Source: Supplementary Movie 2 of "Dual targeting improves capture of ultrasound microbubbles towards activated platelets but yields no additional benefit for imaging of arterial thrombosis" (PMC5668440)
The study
The authors attach ligands for activated platelets to gas-filled, lipid-shelled microbubbles a few micrometres across. They test them in a flow chamber and then as ultrasound contrast agents in mice with carotid artery thrombosis. Three kinds are compared: control bubbles, bubbles carrying the selectin ligand sialyl Lewis a (sLea), and bubbles carrying both sLea and an antibody to the activated platelet receptor GPIIb/IIIa.

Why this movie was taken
It belongs to the flow chamber experiments. Human platelets, activated with ADP, lie on a fibrinogen-coated dish, and bubbles in buffer are pumped across. The chamber is inverted because bubbles float. Single grey-scale light microscopy view, no fluorescent marker. The movie is unlabelled; from the order of the three movies it is probably the sLea-only bubbles, but this is not certain. The matching still images were taken at 15 dynes/cm2; the movie's own shear stress is not stated. The described camera field is 420 × 350 µm; frame timing is not given.

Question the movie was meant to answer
How do the microbubbles behave at the platelet-covered surface under flow?

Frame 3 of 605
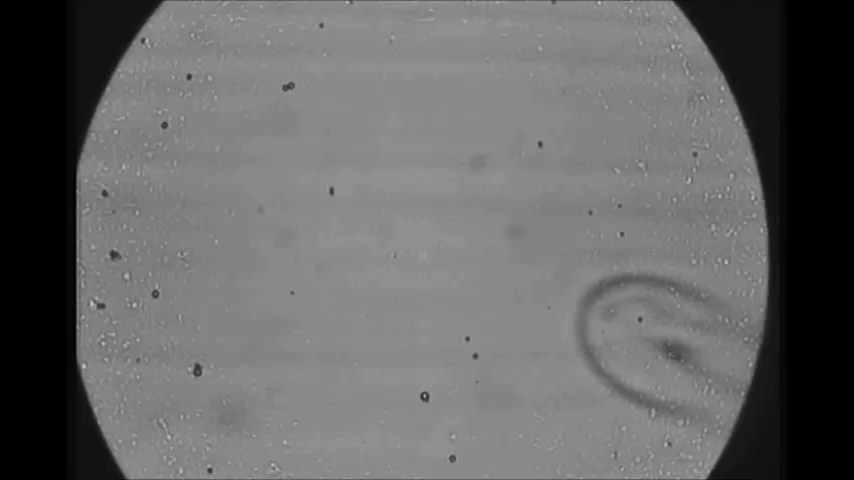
Platelets activated with ADP expose two targets that bubbles can grip. P-selectin moves from their alpha granules to the surface, and the integrin GPIIb/IIIa switches to a conformation that binds fibrinogen, which probably also holds these cells to the coated dish. The platelets appear as small bright specks, scattered or clumped, and are clearest toward the edges of the field. Their apparent scarcity in the centre may be uneven illumination or compression rather than bare fibrinogen.

The microbubbles are the dark discs and rings, since gas scatters light strongly. Buoyancy carries them up against the platelets in the inverted chamber. Shear then drags each bubble along while any ligand bonds resist. Known selectin bonds form and break quickly, so leukocytes roll on P-selectin; sLea bubbles might do the same, whereas an antibody to GPIIb/IIIa should favour firm arrest. The movie tests which behaviour occurs under flow.

About two dozen bubbles already lie sharply focused near the platelet plane, mostly single, with a few pairs and small clusters. Some sit beside platelets, but others lie where none are resolved. One frame cannot separate bound, rolling and passing bubbles; their movement in the next frames will.

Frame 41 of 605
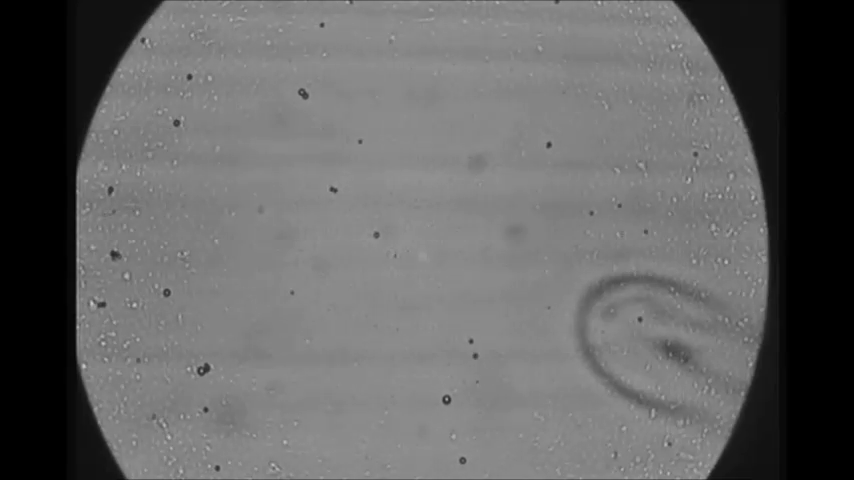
The microbubbles show weak, intermittent adhesion: shear carries many of them slowly downstream, all in nearly the same direction, while others stay put. The largest ring creeps about two of its own diameters. Two bubbles near the upstream edge barely move, hop together, then slow again, and another holds still before jumping abruptly near the end. That stop-and-go motion fits a few bonds breaking and re-forming, as expected for sLea on P-selectin, though synchronous hops could also reflect a brief rise in flow.

One bubble appears briefly and is gone by the next sampled moment, probably carried by the stream, so the creeping bubbles are strongly held back. Drag near the wall alone could slow them somewhat, but not explain the stops. Touching pairs turn as they move or nearly in place, suggesting pivoting on a small contact. The largest ring also carries a tiny companion, which swings from its flank to its upstream side and then disappears over or under it, so this ring may be rolling rather than sliding.

Roughly ten bubbles and clumps do not move, so some attachments last longer. Meanwhile four new bubbles reach the surface and remain. The platelets stay fixed, which rules out stage drift.

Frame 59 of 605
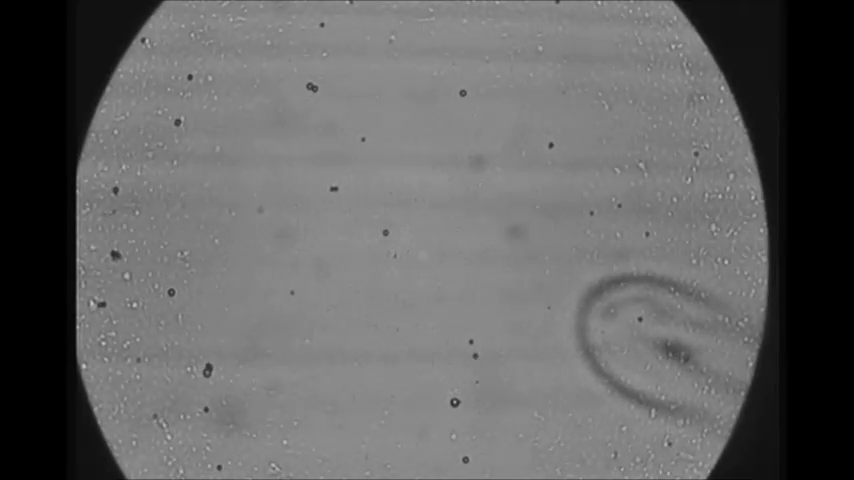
The bubbles keep slipping and catching on the platelet surface, and their steps now look independent. One mid-field bubble inches along, then jumps about one diameter while the largest ring keeps creeping steadily. A smaller ring near the upstream side steps early and then nearly stops. A pulse in flow should move neighbours together, so this timing favours local bonds failing one bubble at a time over the flow rise I raised earlier.

The largest ring probably rolls as it creeps. Its tiny companion went out of sight behind it and now emerges at its front, after about one and a half diameters of travel. That is close to half the ring's circumference, the distance a half-turn without slipping would need.

A new bubble reaches the surface midway and is almost stationary from its first appearance, so it was probably captured on contact. Larger bubbles tend to travel further, while many small ones stay put. This fits shear drag, which rises steeply with size and would load the bonds more heavily, although some rings barely shift.

One touching pair turns to lie along the flow without moving away, and a ring swings around its clumped partner, as expected if one contact holds while drag turns the rest.

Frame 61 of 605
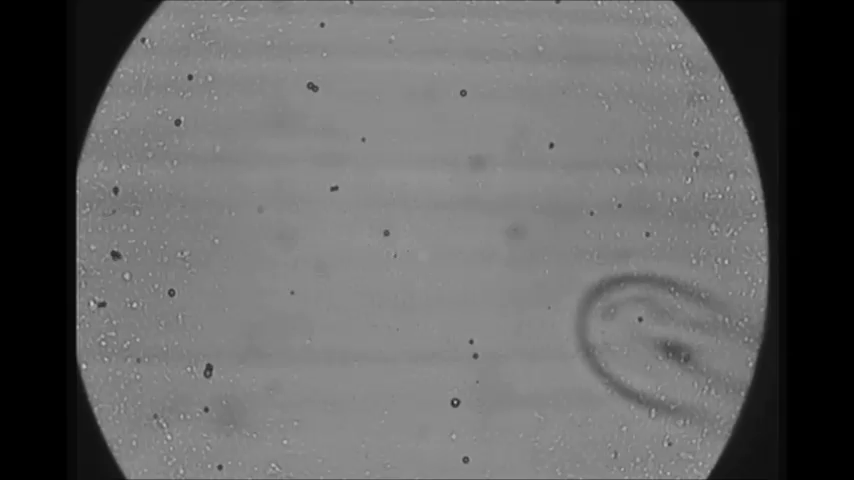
The bubble-platelet contacts hold through this very short interval. No bubble visibly arrives, detaches or makes a clear step, and the bubbles among the platelets at the downstream side keep their positions relative to those cells. The largest ring and the mid-field bubble shift downstream by only a small fraction of their diameters. That is too little to tell slow creep from frame-to-frame jitter.

The quiet spell is compatible with the stop-and-go adhesion described earlier, since even bubbles that slip should pause while their current bonds survive. If these are sLea bubbles, a few P-selectin bonds could probably provide that hold. Two frames this close together cannot separate a brief pause from firm arrest, because the frame timing is unknown. The bubbles that stay put over much longer stretches will be the better test.

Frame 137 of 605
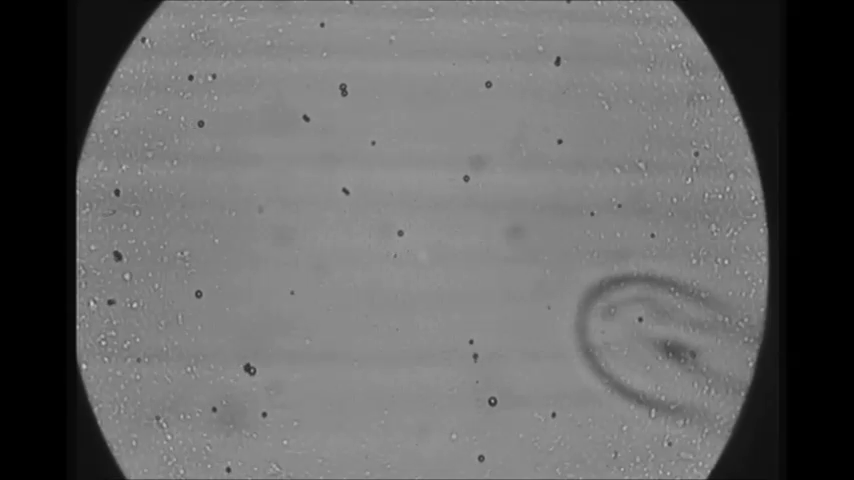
The platelet surface is gaining bubbles faster than shear removes them, even though most larger ones are slipping. At least six new singles or pairs have appeared at different moments and I see no clear loss. One on the upstream side stays put once caught, whereas another, near mid-field, arrives and then keeps creeping.

The largest ring travels about four diameters, but unevenly, almost stalling midway before speeding up. That corrects my earlier description of its creep as steady and fits bonds that rupture and are replaced as new ligand meets platelet receptor, probably sLea with P-selectin. Its companion again shows briefly behind the ring, disappears, and returns to the front about three diameters beyond its last appearance there. One circumference is just over three diameters, so the ring turns once for each circumference travelled, as rolling without slip predicts. Other single bubbles have no surface mark, so their rolling cannot be distinguished from sliding.

Two touching pairs advance while swivelling back and forth, as if first one partner and then the other catches. Several small bubbles have not moved, which supports size-dependent drag, although firmer local bonding could also hold them.

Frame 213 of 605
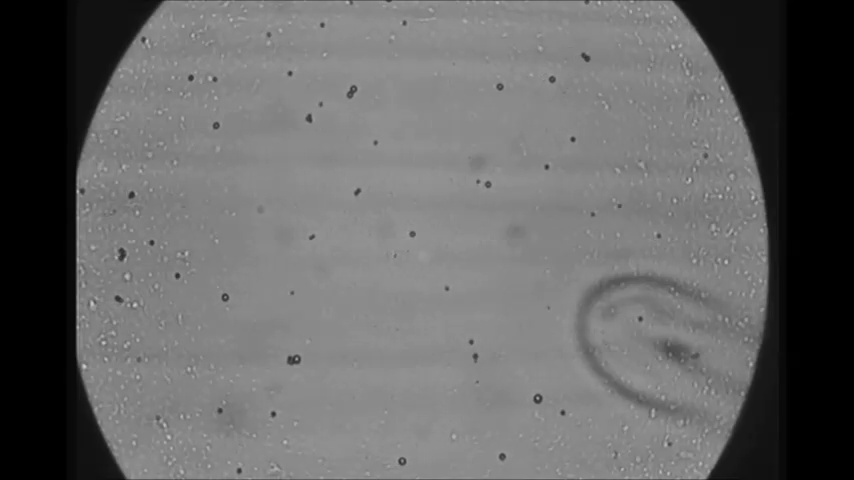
The adherent bubble population keeps growing. About a dozen singles and small pairs have joined the surface at different moments, and every bubble I could follow is still attached. Two newcomers among the upstream platelets hold their places once caught, so bonds probably form within their first contacts. Continued delivery by flow and buoyancy sets the supply, though, so accumulation alone does not prove specificity.

The largest ring still gives the clearest evidence for rolling. Its companion shows behind, then in front, then behind again, and its frontal appearance comes one circumference after the previous one. The ring-and-clump aggregate turns too. Its ring leads, overlaps the clump, falls behind it, blurs with it during a fast step, then leads again, about five ring diameters downstream. That suggests end-over-end tumbling, with trailing contacts releasing as new ones form, although turning in the surface plane could contribute.

The largest ring covers a similar distance in all but makes its main jump earlier and then nearly stalls. These mismatched timings again point to local bond failure, compatible with short-lived sLea–P-selectin bonds, while several small bubbles remain fixed.

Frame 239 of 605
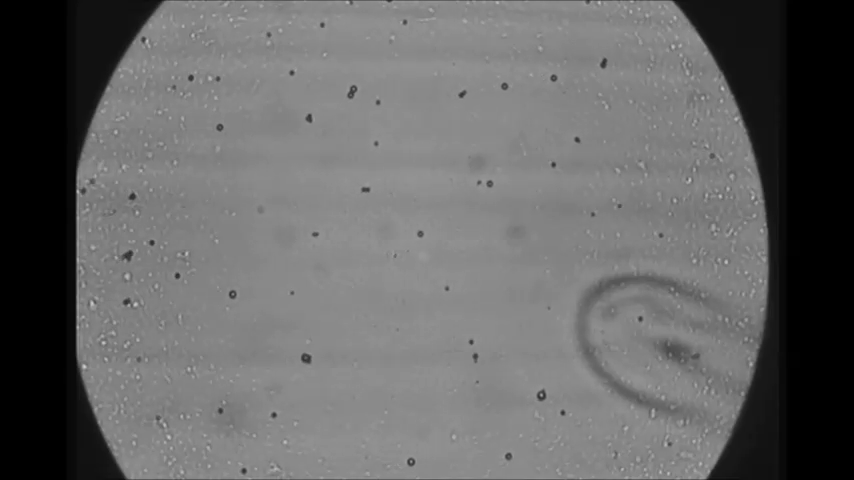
The bubbles keep cycling between hold and release, and one now probably shows recapture. A small single that had only just landed leaves its site early on, and a matching one appears about ten of its own diameters directly downstream, where it stays; loss of one bubble and capture of another remains possible.

The ring-and-clump aggregate supports tumbling. It is pinned with its ring leading for nearly the whole interval, then shifts about one ring diameter as ring and clump overlap. A trailing bond probably failed and drag swung the aggregate over its forward contact. Two upstream clumps also turn and advance late, which could hint at a small flow rise, but a pair and a triplet nearby do not respond, and the neighbouring ring advanced mainly earlier.

One mid-field pair turns along the flow early, then holds. The largest ring scarcely moves despite its higher expected drag, so bond number or placement must matter alongside size. A new pair arrives and remains.

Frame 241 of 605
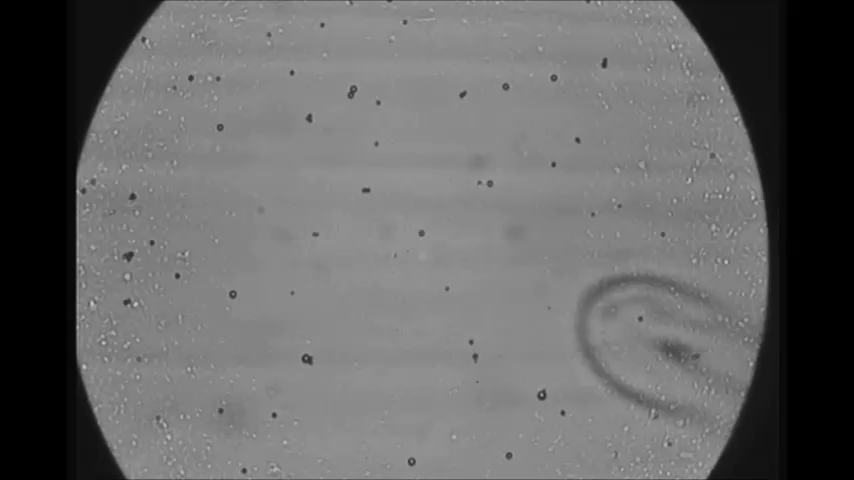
The ring-and-clump aggregate carries on the tumble that began just before this interval. Its clump, which had overlapped the ring, now emerges on the downstream side while the ring itself hardly moves. The clump has therefore gone from trailing, through overlap, to leading, the order expected if the ring's contact with the platelet surface holds as a pivot and drag swings its partner forward. This strengthens the case for end-over-end turning, although part of the turn could still lie in the surface plane.

One small bubble newly appears beside a platelet near the downstream margin, possibly caught there. Elsewhere the contacts mostly hold, with no clear detachment. The mid-field ring, another ring near the top and one small downstream single edge forward by a fraction of a diameter, while neighbouring singles and pairs keep their places. That mismatch argues against drift or a shared pulse of flow and probably reflects local slipping of short-lived bonds, but steps this small over two frames remain close to jitter.

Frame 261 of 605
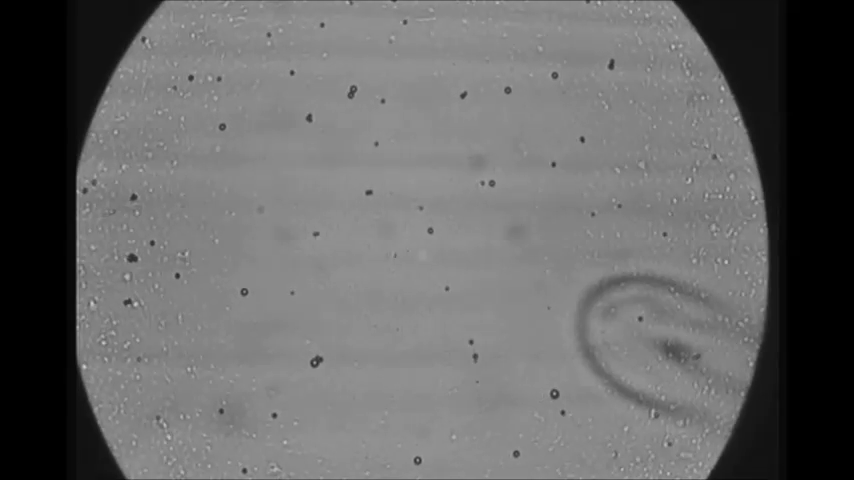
The largest bubble now shows hold and release clearly. It steps downstream, sits almost still, then jumps again at the end, covering just over one diameter in all. During the first step the mid-field ring and the aggregate's clump also advance, so a brief rise in flow may have helped. The final jump is not matched by comparable jumps elsewhere, which better fits sudden failure of that bubble's own bonds. Its small companion sits on the downstream flank while the ring holds and is hidden after the final jump, as in its earlier turns, so the ring probably rolled forward and carried it over or under.

The aggregate adds a correction to my emphasis on end-over-end tumbling. Its clump swings out ahead and nearly holds while the ring moves around to one side, so this part of the turn lies largely in the surface plane. The pivot has probably passed from ring to clump.

One new small bubble arrives midway and barely moves afterwards, consistent with prompt capture. Several small singles and a pair remain fixed under the same stream, so firm and slipping attachments still coexist.

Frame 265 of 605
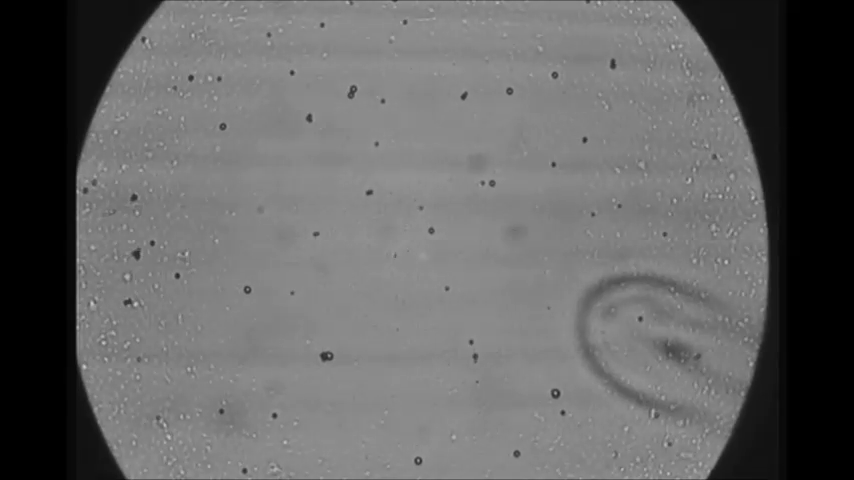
The ring-and-clump aggregate makes its quickest turn yet, again by holding at one contact while drag swings the rest. The clump was leading, but the ring sweeps from behind it, overlaps it and comes out ahead. The ring travels almost two of its own diameters while the clump shifts only about half of one. Bonds under the ring probably failed while those under the clump held as a pivot. Because the ring's path crosses the clump's position, this half-turn looks end-over-end again, although a fast swing around its side remains possible. The aggregate probably mixes both kinds of turn.

Farther upstream, a clump among the platelets also swivels and edges forward, and a nearby ring slips by about half a diameter. Two bubbles downstream inch along too, so a small rise in flow may have helped. It cannot be the whole cause, since the largest ring scarcely moves and many small bubbles and pairs hold. No clear arrival or loss occurs.

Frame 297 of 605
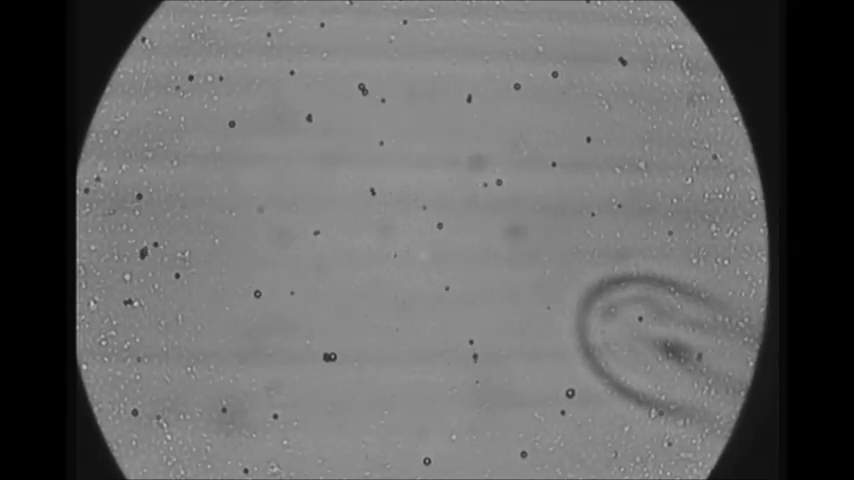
Bubbles keep losing and regaining hold at different moments, so local bond turnover still seems to set most of the motion. The largest ring makes its main step early, then settles into a slow creep, travelling about one and a half diameters overall. A ring nearer the upstream platelets does the reverse: it holds almost still for most of the interval, then jumps about one diameter late. Another upstream ring and the mid-field ring also advance around then, so a small rise in flow may have added to the load.

The upper ring pair gives a clear swivel. Its smaller partner trails, moves alongside, then swings ahead as both slip downstream, the turn expected when drag acts around an uneven or shifting contact. A mid-field pair rotates too, with little travel.

One new bubble is caught upstream early and creeps on rather than arresting. Many small bubbles do not move under the same stream, and the ring-and-clump aggregate, so mobile before, advances only about half a ring diameter with its ring still leading.

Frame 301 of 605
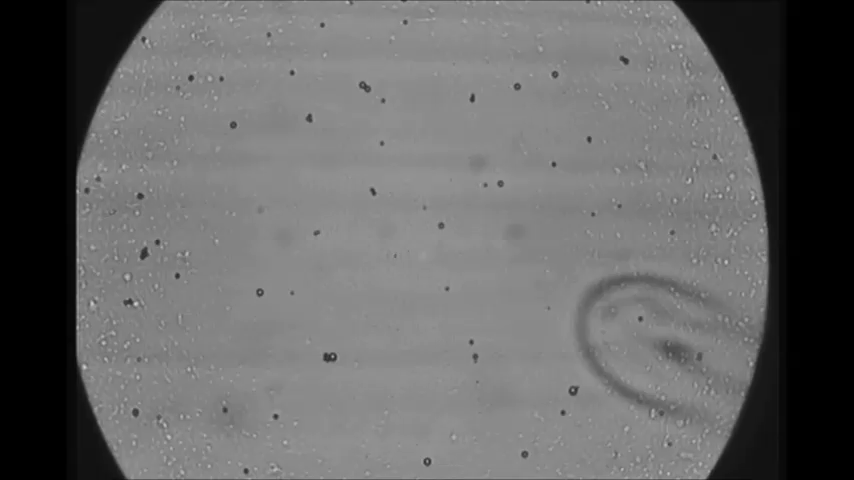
The largest bubble is turning as it advances, because its small companion has come back into view. Hidden since an earlier jump, it now shows as a small bump on the ring's downstream flank as the ring advances a fraction of its diameter. It returns there about three diameters beyond its previous frontal position, again close to one circumference of the ring. A newly attached bubble could look the same, but would not be expected to repeat this spacing. The companion therefore serves as the surface mark that single bubbles lack, and it supports rolling over pure sliding. In leukocyte rolling, stressed selectin bonds at the rear break while new ones form underneath (PMC4474963); short-lived sLea–P-selectin bonds could do the same here.

The upper ring pair continues its swivel, its smaller partner swinging further downstream while the ring barely moves. The clump among the upstream platelets also changes shape, probably by turning.

Several other rings and pairs edge forward by a fraction of a diameter, so a slight flow rise is possible. The ring-and-clump aggregate and many singles nonetheless hold, so local bonding still decides which ones slip.

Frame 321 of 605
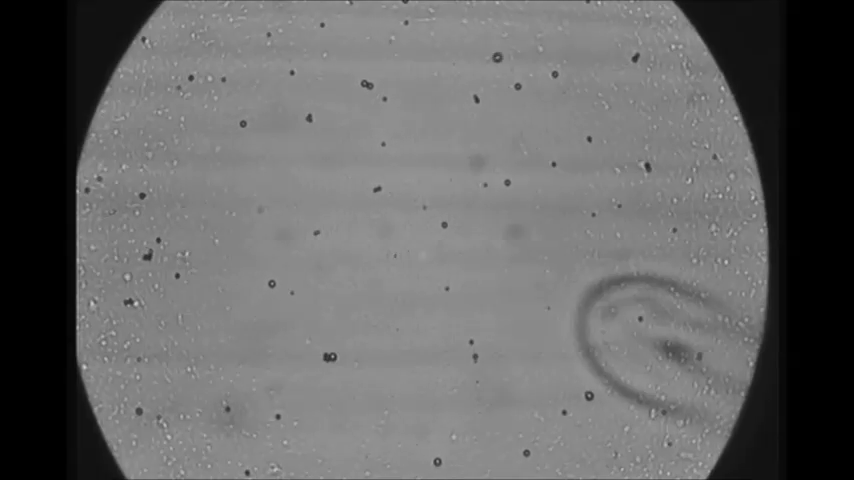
Several bubbles lose hold together early on, so a slight rise in flow probably loads their bonds, while local adhesion decides how each responds. Several rings and a downstream pair step in the first third. One upstream ring then pauses before slipping again, whereas the largest spreads its advance of about one and a half diameters across the interval. The ring-and-clump aggregate and many small bubbles do not move.

That upstream ring also moves about one diameter across the stream, unlike its neighbours, perhaps because bonds formed off-centre steer it. The mid-field pair quickly swings into line with the flow, then tilts past it, as if its anchoring contact shifts. The largest ring's companion passes from the downstream flank to the upstream flank before fading from view at the end. The ring advances about half a circumference during that change, which again fits rolling.

A new pair arrives downstream early and nearly holds, suggesting prompt capture. A large new ring appears only at the end, so it may simply be passing.

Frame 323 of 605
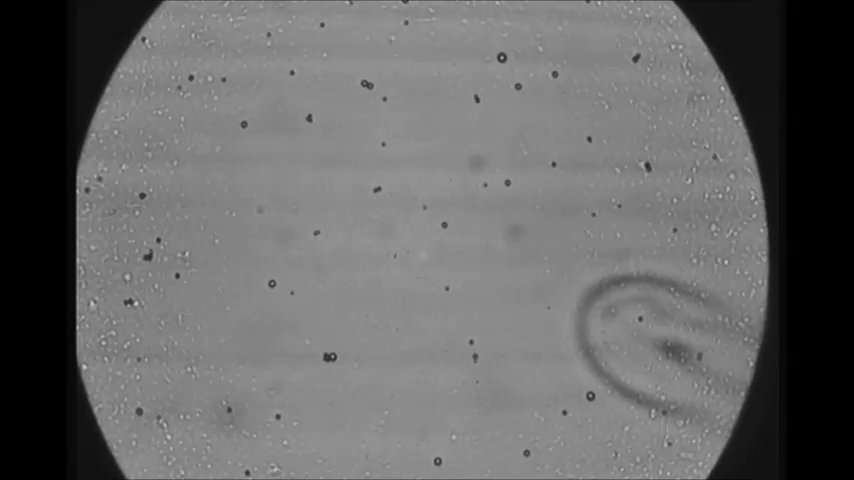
The large new ring near the top is being captured rather than passing through. It comes into sharp focus where it first appeared and advances only a little under half its diameter, far less than a bubble carried freely by the stream should. Ligand on its shell has probably bonded to platelet receptor and taken up the drag. Its slow step stands alone: the earlier largest ring, the upper ring pair and the ring-and-clump aggregate barely shift, so a general rise in flow is not needed to explain it.

A downstream ring, a small upstream single and one upstream ring each edge forward by a fraction of a diameter, close to jitter. The companion of the earlier largest ring remains unresolved, so these two frames add nothing on its rolling.

No bubble is clearly lost, and the mid-field pair keeps nearly the same tilt, so its contact holds for now.

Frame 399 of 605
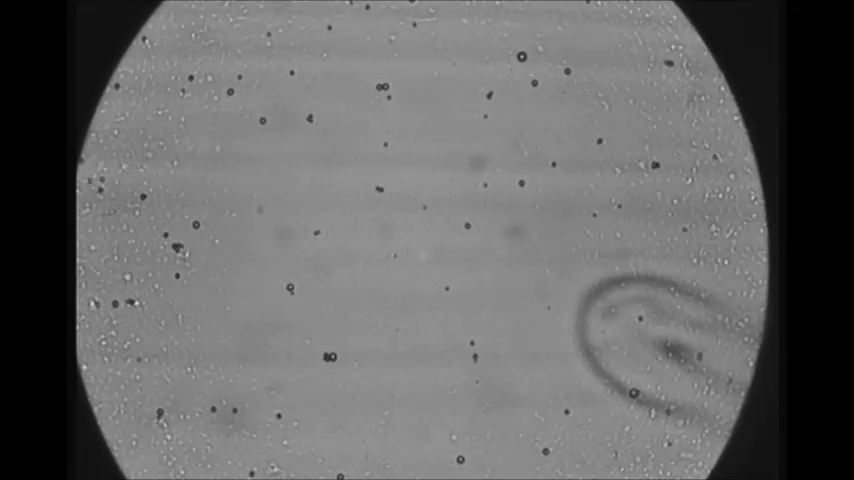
Bond turnover sets the pace for each bubble separately. A large ring near the top holds almost still for most of the interval, then jumps about one and a half diameters at the end, while a similar-sized ring on the lower downstream side creeps throughout and covers more than four. Such different timing under one stream again favours local bond failure, although the local flow need not be identical.

The upper ring pair briefly stacks into one dark body and re-emerges downstream, lined up with the flow, which supports end-over-end turning. The upstream clump changes shape as it advances through the platelets, probably tumbling, beside a single that never moves.

Several bubbles join the surface. One new upstream ring slows after arrival, probably as it gains bonds; another keeps slipping. A creeping ring also drifts up to a fixed small bubble, showing that apparent partners can be chance neighbours. The companion used to judge rolling was different, because it travelled with its ring and reappeared once per turn. The ring-and-clump aggregate stays anchored.

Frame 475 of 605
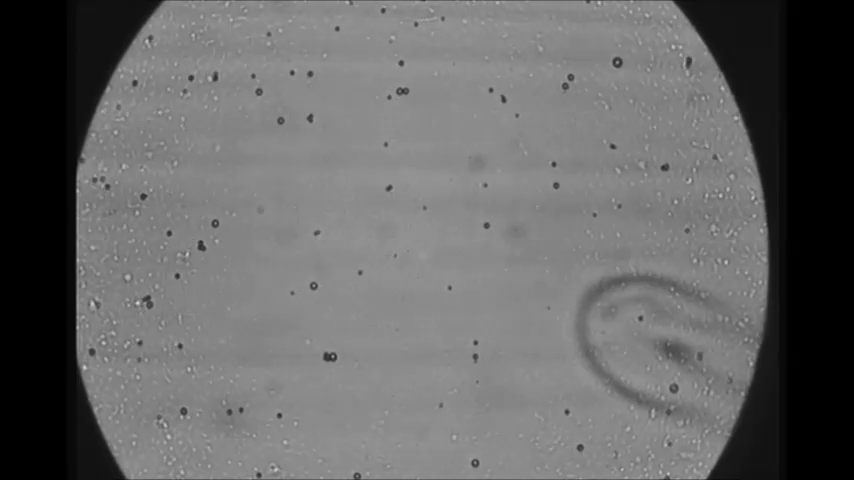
The clearest evidence yet for local bonding comes from two similar-sized rings near the upper downstream side. The trailing one creeps about four diameters, while the leading one, just beside its path, hardly moves and is nearly caught. A shared flow rise cannot explain that gap, so differences in bond number, or in P-selectin on the platelets beneath, probably do.

The large ring near the top, now the largest, travels about nine diameters, fast at first and then slowing. A small single shifts several diameters early and then holds, probably release and recapture, though one bubble could have replaced another. A mid-field ring makes one sudden jump of about two diameters just past midway, while the small bubble beside it stays put.

The upper ring pair overlaps into one body again and re-emerges downstream, passing a fixed single. Another ring leaves its apparent companion behind, confirming that it was only a neighbour. Upstream, a slipping single joins a clump. Several newcomers are nearly held soon after arrival, and the ring-and-clump aggregate stays anchored.

